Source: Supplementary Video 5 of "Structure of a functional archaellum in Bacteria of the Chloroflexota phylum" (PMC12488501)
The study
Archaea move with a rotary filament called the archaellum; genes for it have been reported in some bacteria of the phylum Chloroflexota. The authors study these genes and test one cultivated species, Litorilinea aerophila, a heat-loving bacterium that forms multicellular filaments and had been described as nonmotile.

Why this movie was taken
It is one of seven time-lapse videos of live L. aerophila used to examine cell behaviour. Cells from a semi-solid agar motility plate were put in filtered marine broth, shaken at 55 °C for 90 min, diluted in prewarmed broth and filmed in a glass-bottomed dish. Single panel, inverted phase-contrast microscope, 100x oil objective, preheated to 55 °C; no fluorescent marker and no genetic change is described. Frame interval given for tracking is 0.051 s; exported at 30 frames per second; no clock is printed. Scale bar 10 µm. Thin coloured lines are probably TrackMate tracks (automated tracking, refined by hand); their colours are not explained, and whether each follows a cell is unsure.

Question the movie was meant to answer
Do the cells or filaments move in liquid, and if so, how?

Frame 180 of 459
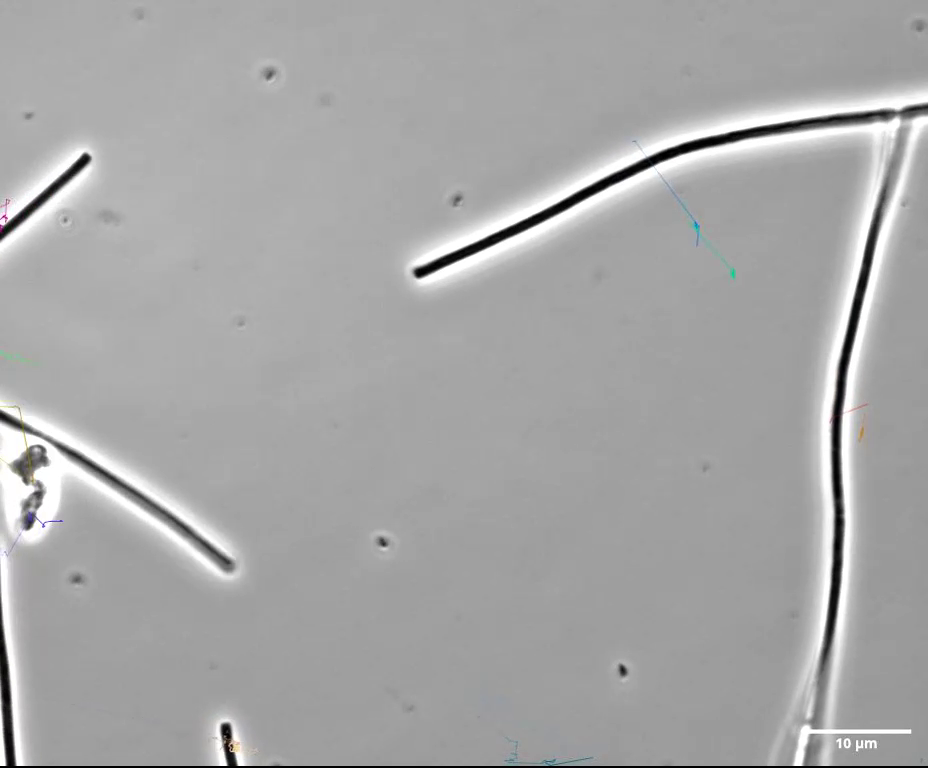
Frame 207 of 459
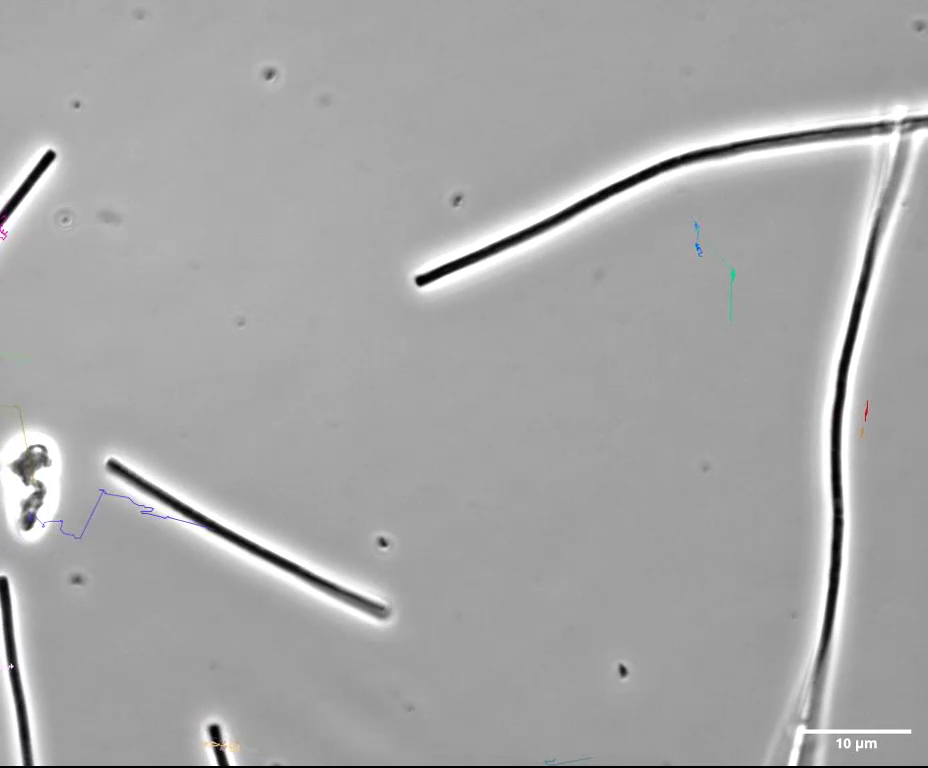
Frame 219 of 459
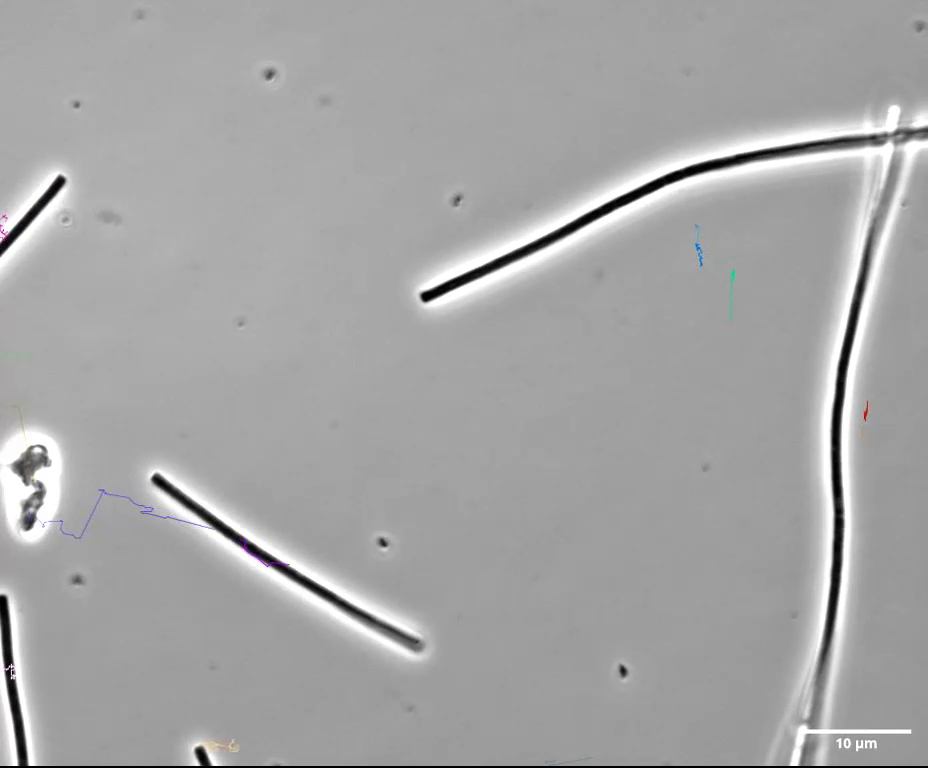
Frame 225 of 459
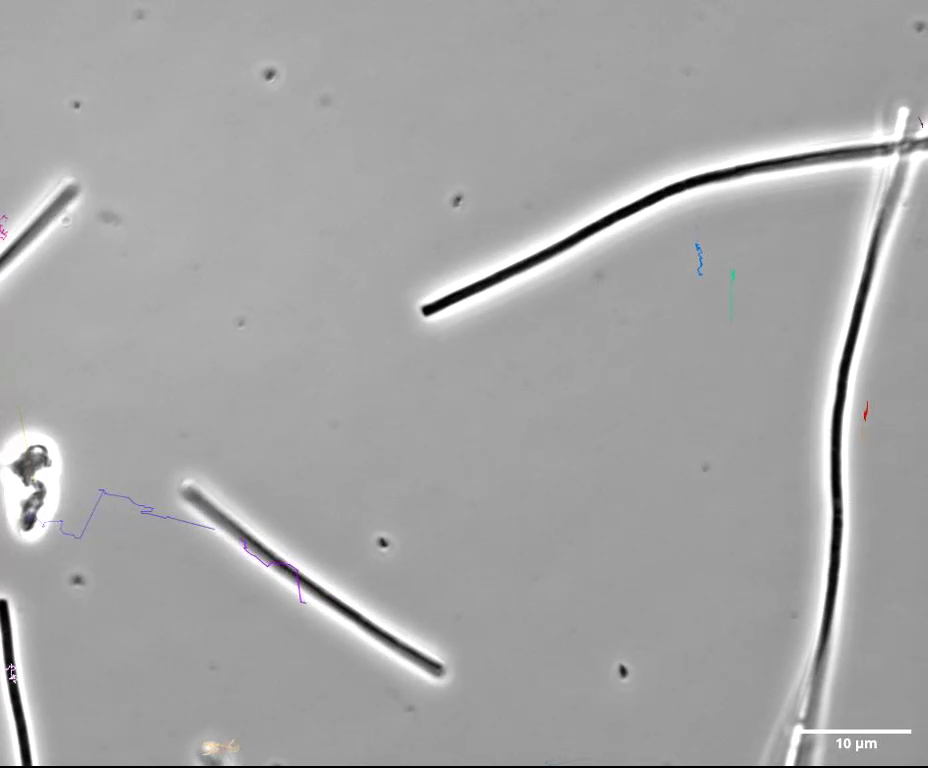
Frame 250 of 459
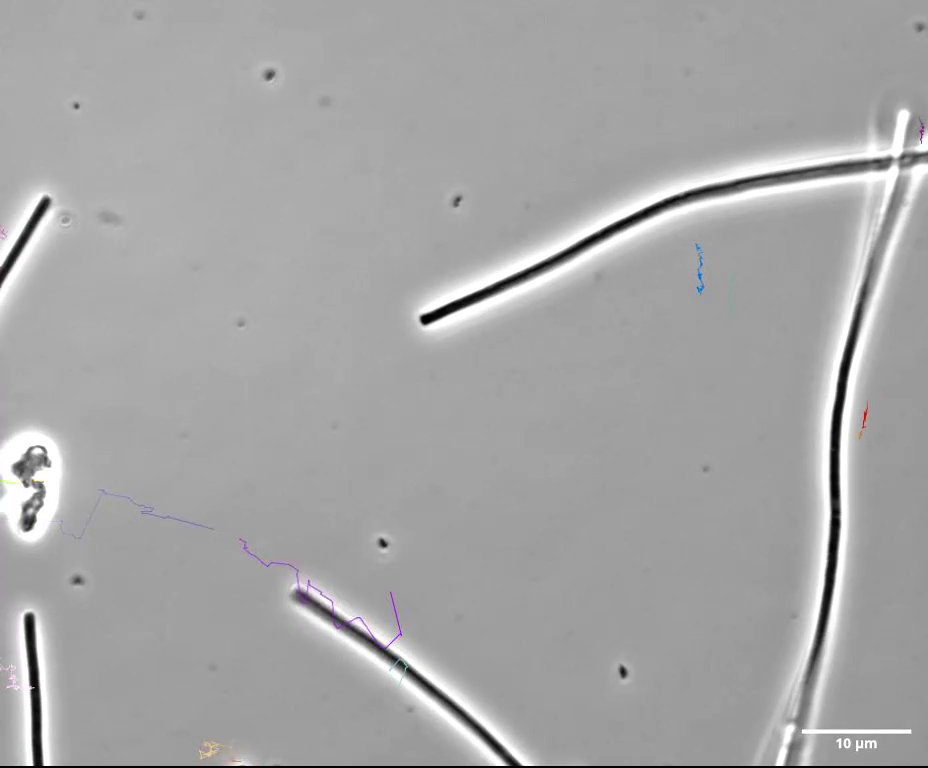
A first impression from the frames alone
The slightly bent swimmer rolls steadily, about 3.5 turns per second, while advancing about 3 µm per turn. Seen: the bend changes sides and back repeatedly while the ends go in and out of focus out of step with it, and both ends advance together. Established: a body driven by a rotating filament must counter-rotate to balance torque. Inference: the bend acts as a built-in rotation marker, so body rotation can be measured without labels. Shear is an unlikely cause, because a chain pointing along its travel would need a very high shear rate to spin about its long axis this fast, and the nearby bent chain does not roll.

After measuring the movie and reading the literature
Swimming bacterial chain rolls about three times per second
A slightly bent, 28 µm chain of heat-loving bacteria rolls about its long axis about three times per second while it swims lengthwise, moving about 2.3 µm per turn, as expected if a rotating filament drives it, although the filament itself was not seen or tested.

First, what could not be tested: nothing here removes the archaella or the energy supply, and flow was not measured. The rolling is seen; its cause is inferred.

Litorilinea aerophila is a filamentous bacterium with archaella, rotary filaments otherwise known from archaea. A free body driven by such a filament must turn the opposite way (established physics). A straight rod hides the turn; a bent one shows it.

In this movie one 28 µm chain shows about ten turns. Its bend changes sides about every 2.7 displayed frames, by about 1 µm each way. The deciding test is focus. In frames 218-244 the leading end and the middle darken in antiphase, each near a quarter cycle from the bend; in frames 192-218 the end does so but the middle is too weak. In-plane flexing cannot do this; a rigid turning bow must. The chain travels along its axis without sideways drift, against rolling on the glass. A kinked chain in the same frames shows no such rhythm (0.048 µm, R2 0.01), though it may be attached.

Two numbers change. Every fourth displayed step is about double, so about one frame in five seems missing. With 0.051 s as camera interval the roll is 2.9 turns per second and the speed 6.5 µm/s; otherwise 3.6 and 8.3. Advance per turn is 2.3 µm on either clock, not 3.

Across the six movies, 3 of 9 tracked chains that were long and travelling roll clearly, in Videos 1, 2 and 5; in each, one end and the middle are near antiphase in at least one window. Two more have a bend rhythm but no focus support, and four give no usable signal. The 53 µm chain gives only two to three cycles. Video 6 was untested and Video 3 unopened. I make no claim about length.

The source paper says that poles rotate, that this indicates torque, and that slow body rotation occurs in Videos 3 and 7; my tracker found no clear roll in Video 7. Fig. 4 and the supplement show no rotation data. Measuring body rotation and distance per turn by phase contrast is established for Helicobacter. What is left is a measurement in a multicellular, archaellum-bearing bacterium.

The drag estimate is about 380 pN nm at the measured width, or about 850 at an assumed 0.5 µm radius, against 160 for one Halobacterium archaellum. More than one filament is possible, not shown. Mutant, poison and faster unbroken recording would settle cause and torque.

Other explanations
(1) In-plane flexing: no quadrature focus change expected; contradicted in this chain; about 2%.
(2) Shear in a flow: roll is at most half the shear rate times the sine of the misalignment, so 18 rad/s needs over 36 per s even crosswise, and the chain lies along its travel. For it: out-of-focus chains cross fast at frames 354-393 and flow was not measured. Against: the top chain in the same frames does not roll, though it may be attached. About 4%.
(3) Contact rolling on the glass: predicts up to 5.8 µm/s sideways; observed -0.02; under 2%.
(4) Thermal roll: rms 1.3 rad in 3.3 s for the measured width (my earlier figure of under 1 rad was too low) against about 60 rad, regular; excluded.
(5) Dragged corkscrew body: needs a body pitch of 2.3 µm or less; the shape is one shallow bow; very unlikely.
(6) Aliasing: a rate near 16-17 Hz is not strictly excluded, but would need five to six times the torque.

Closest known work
Nearest: PMC12488501, the source (opened): same species and videos, reports body rotation and torque-driven motility in words. Left as new: rate, advance per turn, focus phase test, repeat in 3 of 9 eligible chains.
PMC10058440 (opened by passages): review of Helicobacter; phase-contrast measurement of speed, body rotation rate and V/Omega, the distance per body turn, and torque computed from body rotation. The method is thus established; differs in organism, flagellum and single helical cells rather than multicellular chains.
PMC6534597 (opened by passages): one Halobacterium archaellum, 160 pN nm, 0.5-30 Hz, beads on fixed cells.
PMC13319060 (opened by passages): L. aerophila envelope; no rotation rate in passages shown.
PMC7834020 (not opened): H. pylori swimming asymmetry. Kinosita et al. 2016, Halobacterium archaellum rotation: from memory, not retrieved.

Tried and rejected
Duplicate frames: none. Uniform clock: a mod-4 step fit raises R2 from 0.81 to 0.88. A check (tracker) and a check (width and control) gave no output; redone as checks. My first torque figure of about 800 pN nm used an assumed radius; the measured width cuts it to about 380. Slower roll in longer chains: rejected as a claim, because only 3 chains are clear and they may differ in number of filaments. Video 4 (16.7 µm, 4.4 Hz, bend R2 0.74 in frames 36-66) and Video 1 (22.1 µm, 5.9 Hz) downgraded: focus shows nothing at the bend frequency. The 52.6 µm chain: only 2-3 cycles; its second end lags at -44°, not a simple bow. Slow 0.4-0.8 Hz fits to short or stuck cells in a check, including 0.29 µm for the 54 µm chain in this movie, are not counted. Frames 245-248 were mis-segmented and not used.

